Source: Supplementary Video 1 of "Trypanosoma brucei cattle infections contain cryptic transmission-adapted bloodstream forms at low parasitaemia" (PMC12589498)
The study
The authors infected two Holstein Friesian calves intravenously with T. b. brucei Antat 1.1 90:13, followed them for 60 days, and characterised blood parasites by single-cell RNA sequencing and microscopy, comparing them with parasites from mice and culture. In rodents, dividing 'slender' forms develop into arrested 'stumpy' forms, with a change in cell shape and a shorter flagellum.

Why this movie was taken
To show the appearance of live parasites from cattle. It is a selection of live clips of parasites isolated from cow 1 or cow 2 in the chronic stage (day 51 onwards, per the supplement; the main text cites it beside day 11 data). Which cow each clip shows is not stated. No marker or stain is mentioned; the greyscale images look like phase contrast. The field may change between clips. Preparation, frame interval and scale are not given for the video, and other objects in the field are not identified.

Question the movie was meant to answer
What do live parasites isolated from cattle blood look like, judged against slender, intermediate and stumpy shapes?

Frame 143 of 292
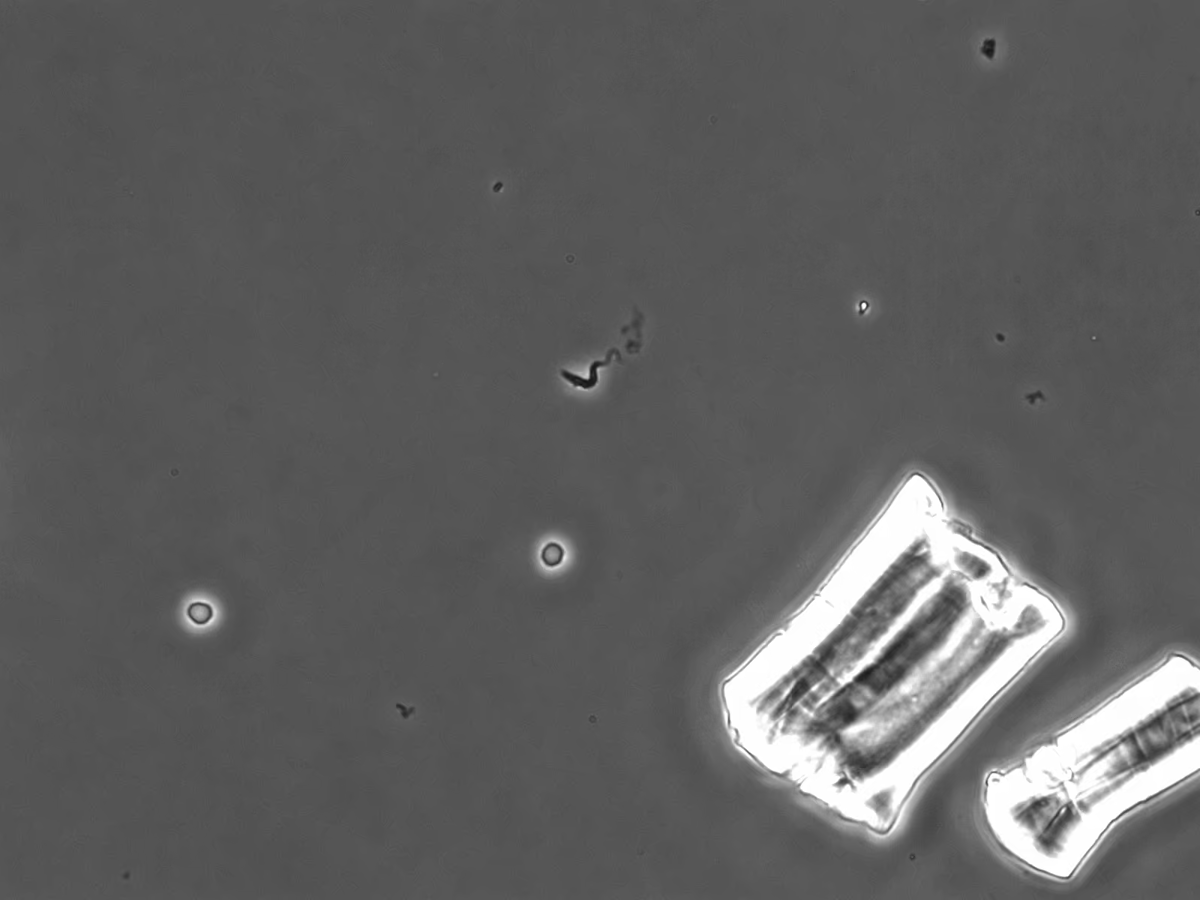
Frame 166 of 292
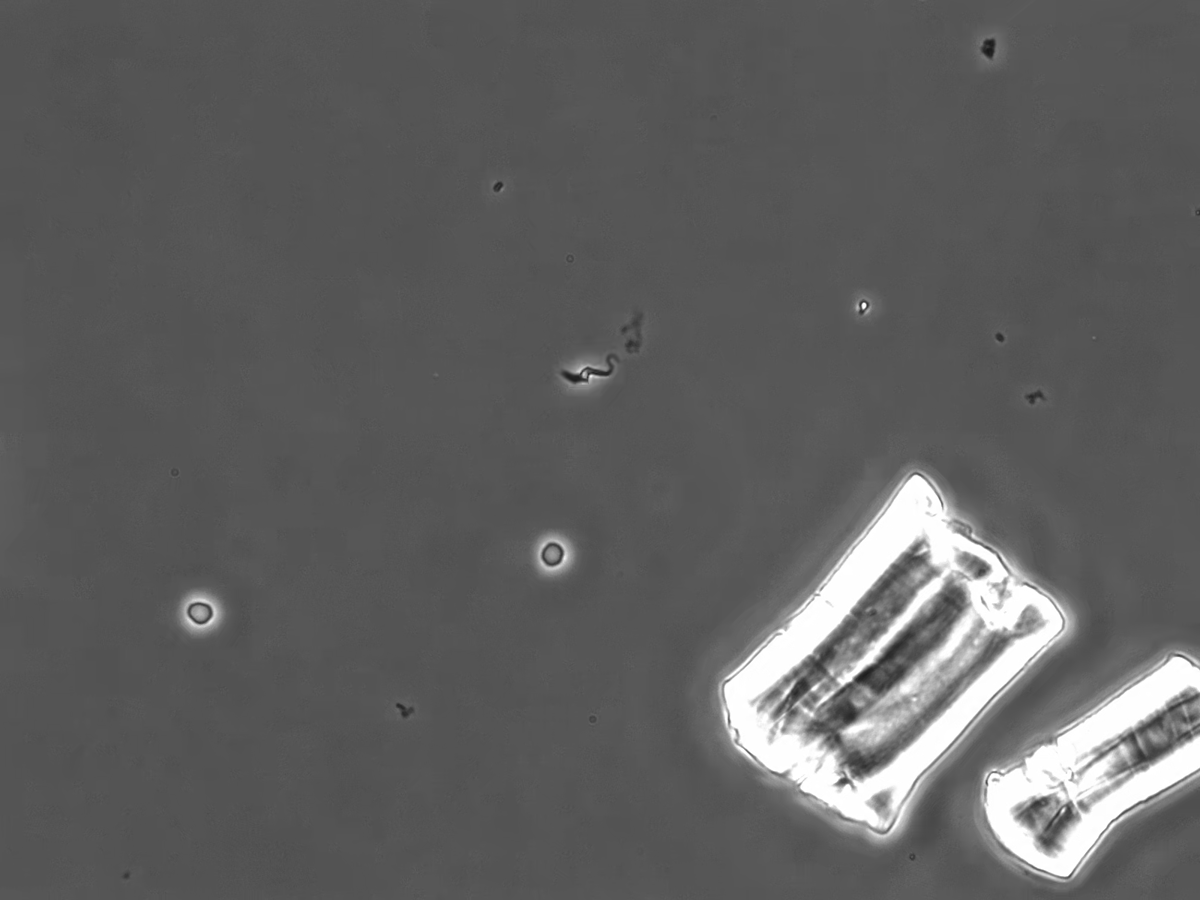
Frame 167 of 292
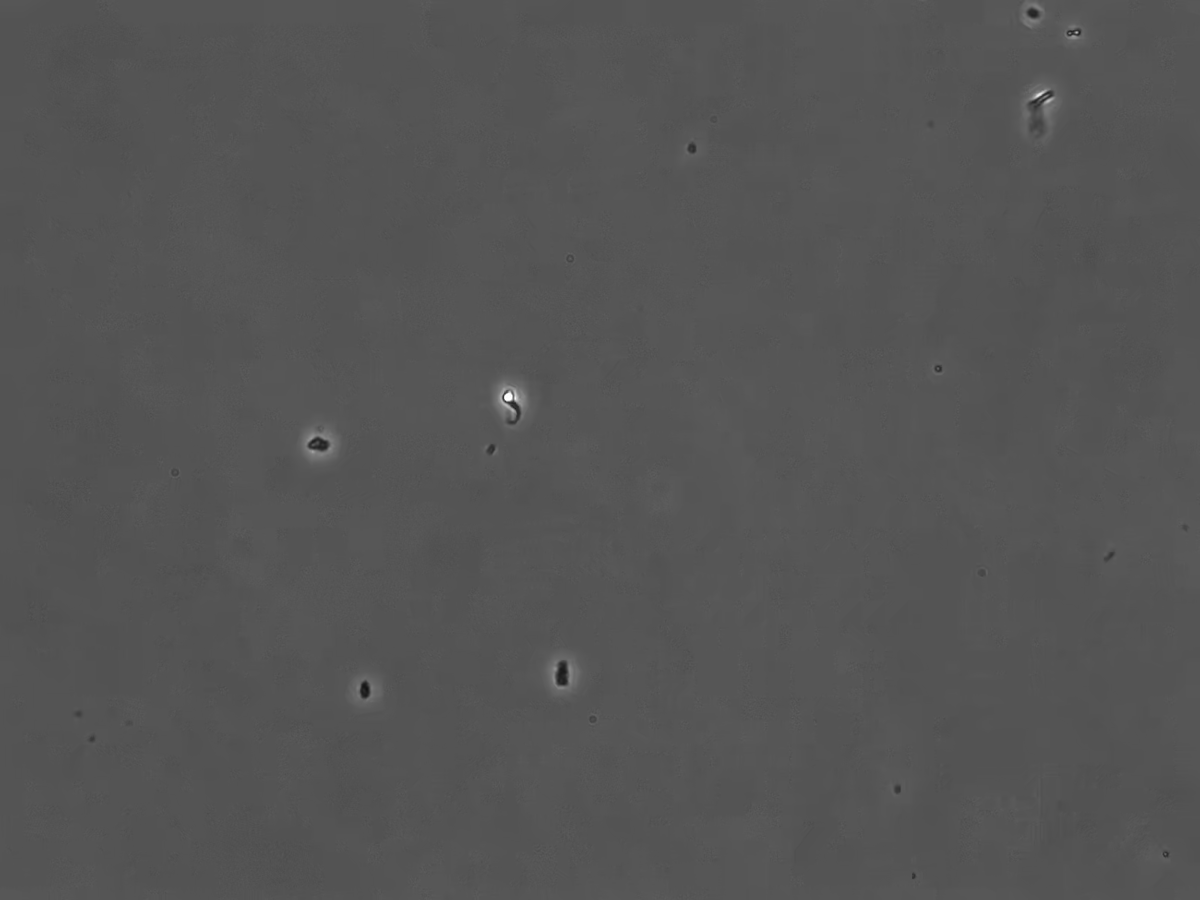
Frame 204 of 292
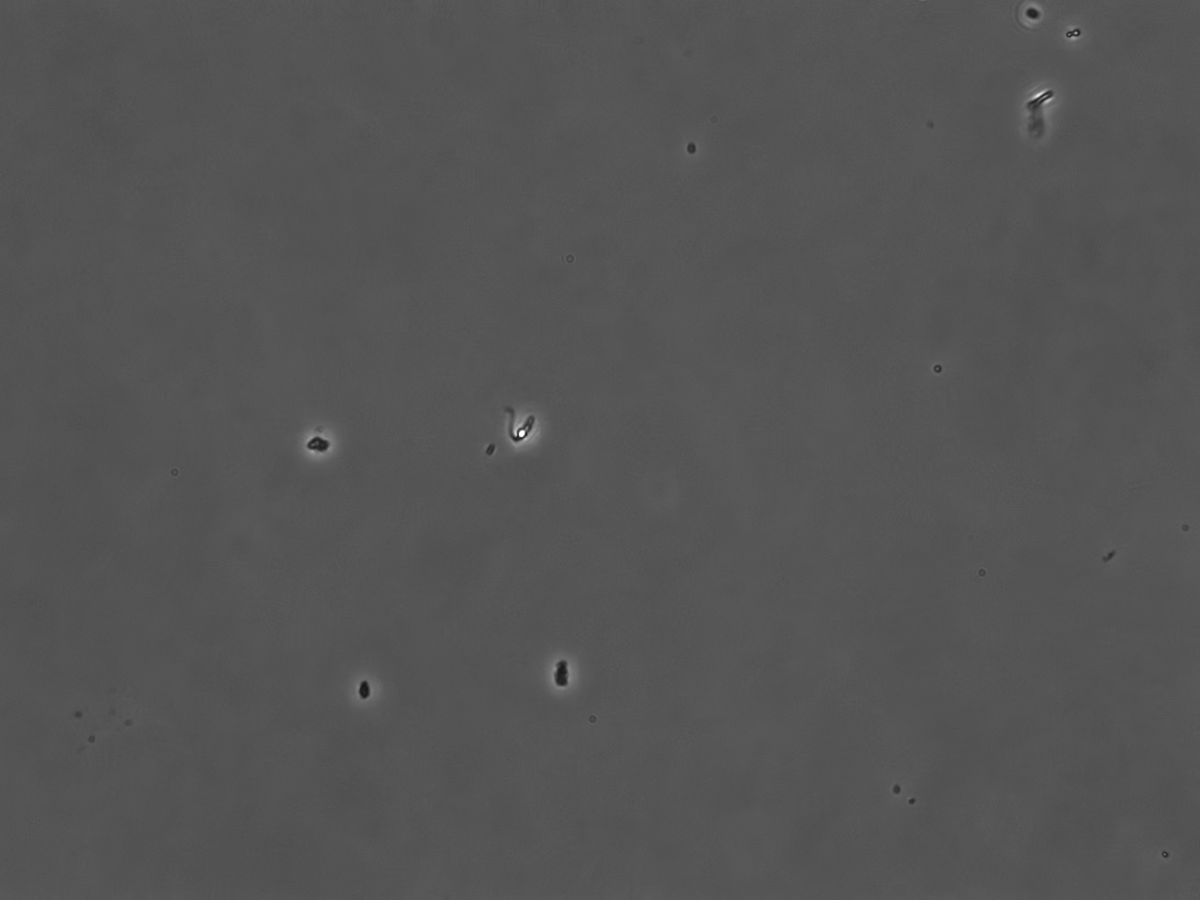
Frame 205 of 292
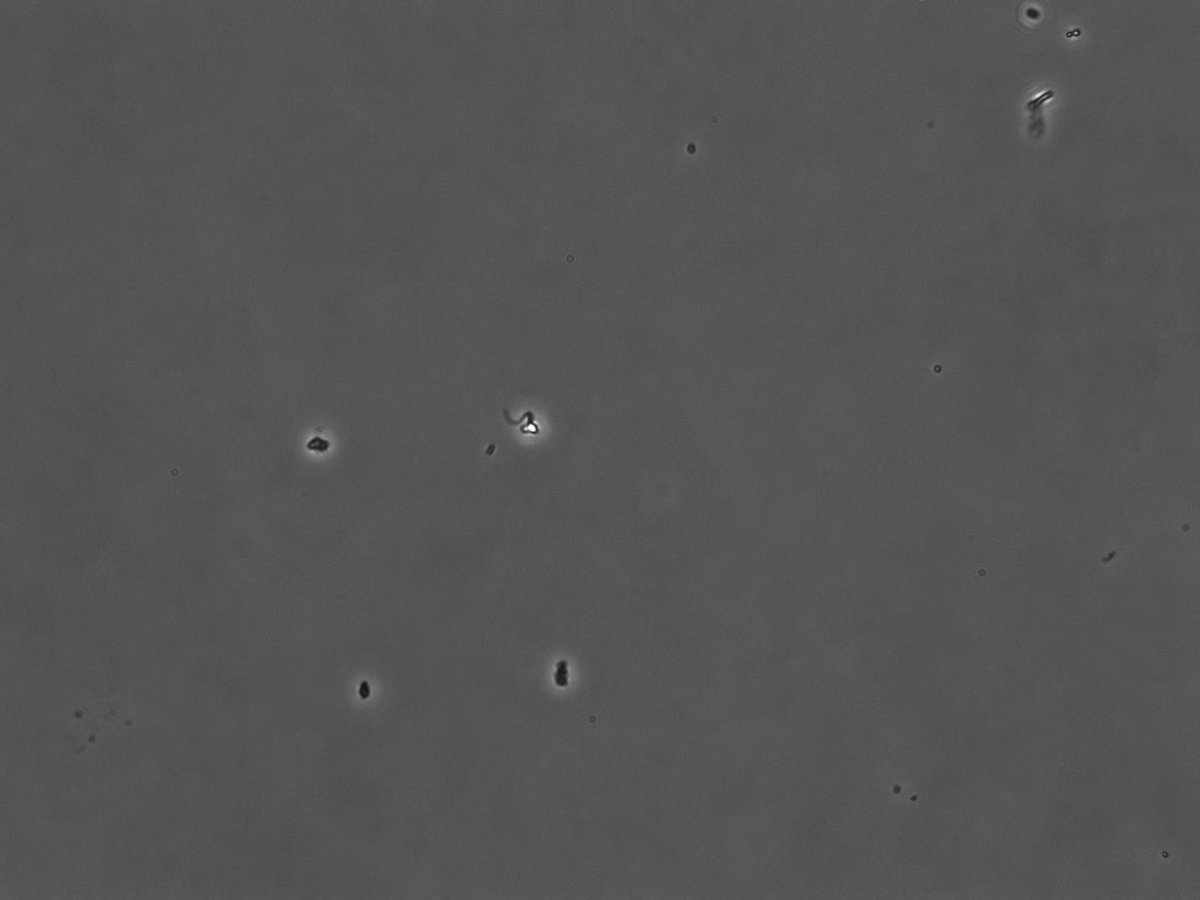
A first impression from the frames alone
Stout body combined with a long thin whip, narrowing abruptly instead of tapering. Seen: these three parasites keep a thick dark rear through many postures, then narrow quite suddenly into a long wavy thin stretch. In the 206-238 cell that stretch is about half the curved length. Known from rodents: slender-to-stumpy development combines body thickening with a shorter flagellum. Inference: in cattle the two shape changes may be uncoupled or follow a different order, so the slender/intermediate/stumpy scale may not fit. Alternatives are tilt, a cell preparing to divide, or swelling after isolation.

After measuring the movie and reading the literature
Cattle trypanosomes taper gradually, as usual
Three parasites filmed from cattle blood do have a thick rear and a long thin front, but measurement shows that they usually narrow gradually, are no wider than four other parasites in the film, and look like the same strain's ordinary forms grown in culture.

Slender bloodstream Trypanosoma brucei are long with a long flagellum; stumpy cells are thicker with a shorter one. The first reader saw three cattle parasites with a stout rear and a long thin whip, thought they narrowed abruptly, and suggested that thickening and flagellar shortening might be uncoupled in cattle. The decisive test, width against flagellum length in matched, marked cattle and mouse cells, cannot be run on this movie.

The appearance is real in 3 of 3 cells. In the 206-238 cell, the part thinner than half-maximum is 53% of traced length.

Abrupt narrowing is not confirmed. Along the traced centreline, the 80-to-20% width drop takes 20%, 27% and 17% of length in the three median profiles. A synthetic step gives 4% and a linear taper 23%; four of four comparison cells give 17-24%. Frame by frame, step-like drops occur in 5 of 76 frames of the named cells and 7 of 87 of the others. The upper cell of clip 269 is the most abrupt, with only half its frames clearly gradual at the lower threshold, though 15 of 16 at the higher.

Nor are the three unusually stout: their widths fall inside the range of the four others at both thresholds. Against my reading, their thin fraction exceeds that of all four others at the lower threshold, and of all but a near tie at the higher. They were picked by eye for this, so it is weak evidence. At some rotations the thick part opens into two thin lines, so apparent thickness depends on viewing angle.

The simplest explanation, at about 80%, is an ordinary slender-to-intermediate trypomastigote whose thin anterior end and free flagellum look like one whip. In the 206-238 cell, darkness falls again after width has become constant, which I infer marks the body end. The same strain in culture, without the stumpy trigger, shows the same outline by eye in Supplementary Fig. 6B, so it is not peculiar to cattle.

The paper calls these live cells mostly slender to intermediate, shows similar fixed cells, plots flagellum length but, as far as I found, not width, and discusses incomplete progression towards stumpy. The anteriorly thinning slender body and the spectrum of shapes in mice are in print.

Still untested are coupling of width and flagellum length, division stage and swelling. Seven cells without scale cannot decide them; the missing width-length correlation (r=0.04) is uninformative because widths barely vary. The finding is ordinary and scored low.

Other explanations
1. Uncoupled stumpy development in cattle (stout body with long flagellum): about 5%. For: thin fraction is longer in these cells while width is not reduced; no width-length correlation. Against: 3 of 3 are within the width range of the others; the outline also occurs in culture. Needed test, width against flagellum length in matched mouse and cattle cells, cannot be run. 
2. Intermediate form specifically, slightly thickened with flagellum not fully shortened: about 35%, nested in the best explanation. For: intermediate chronic flagellum lengths. Against: not calibrated here. 
3. Cell preparing to divide, especially the 269 upper cell: about 10%. For: longest traced, 113 px. Against: mean 93.4% 1K1N on days 49-58; no DNA stain here, so untested. 
4. Swelling after isolation: about 5%. For: fixed chronic samples were DE52 purified. Against: similar widths in cell-rich and clean fields; preparation of the movie is not stated, so untested. 
5. Rotation and phase halo exaggerating thick against thin: a likely contributor. For: double-line views in frames 146, 166, 284 and 287.

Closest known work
Nearest: PMC12589498 (source, opened): same cells; reports slender-to-intermediate shape with intermediate flagella; does not measure width or abruptness. What is left as new is only my width profile of seven cells, which shows the ordinary shape. 
PMC12136433 (opened at passages): slender body thins anteriorly, 18 of 24 um, free flagellum beyond, diameter 2-3 um; same shape, not cattle. 
PMC3499580 (opened at passages): live bloodstream form with flagellum protruding freely at the anterior, about 25/3.5 um; not chronic cattle cells. 
PMC10589647 (opened at passages): progressive spectrum of shapes in mice, arrest and stumpy-like transcriptome before shape change; no width against flagellum measure seen. 
PMC3094754 (opened at passages): intermediate forms hard to quantify by shape, persist in chronic mouse infection. 
PMC5617986 (opened at passages): review, intermediate forms described since the early 1900s. 
PMC3671449 (not opened, abstract start only): unusually broad T. congolense in a dog; other species.

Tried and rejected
Single-threshold taper metric: confused by a refractile granule and lost tips. Three-segment fit: unstable in clips 79 and 105, where it gave tapers of 6 px (IQR 4-38) and 22 px (8-48); used only for the stable 206 clip (42 px, 40-44). It gave 24 px (12-32) for clip 143 and 25 px (14-34.5) for 269 upper, shorter than 206 but above the step control of 6 px. 90-to-10% metric: failed its own step control (0.47) and crashed through my scaling bug. Erythrocyte scale: inconsistent. Model equation of PMC12136433: as printed it goes negative past mid-length, so I held the radius constant there; it is a rough control only. Lower cell of 269-292 dropped because a bright boundary corrupts tracing; clips 35, 52 and 167 only viewed.

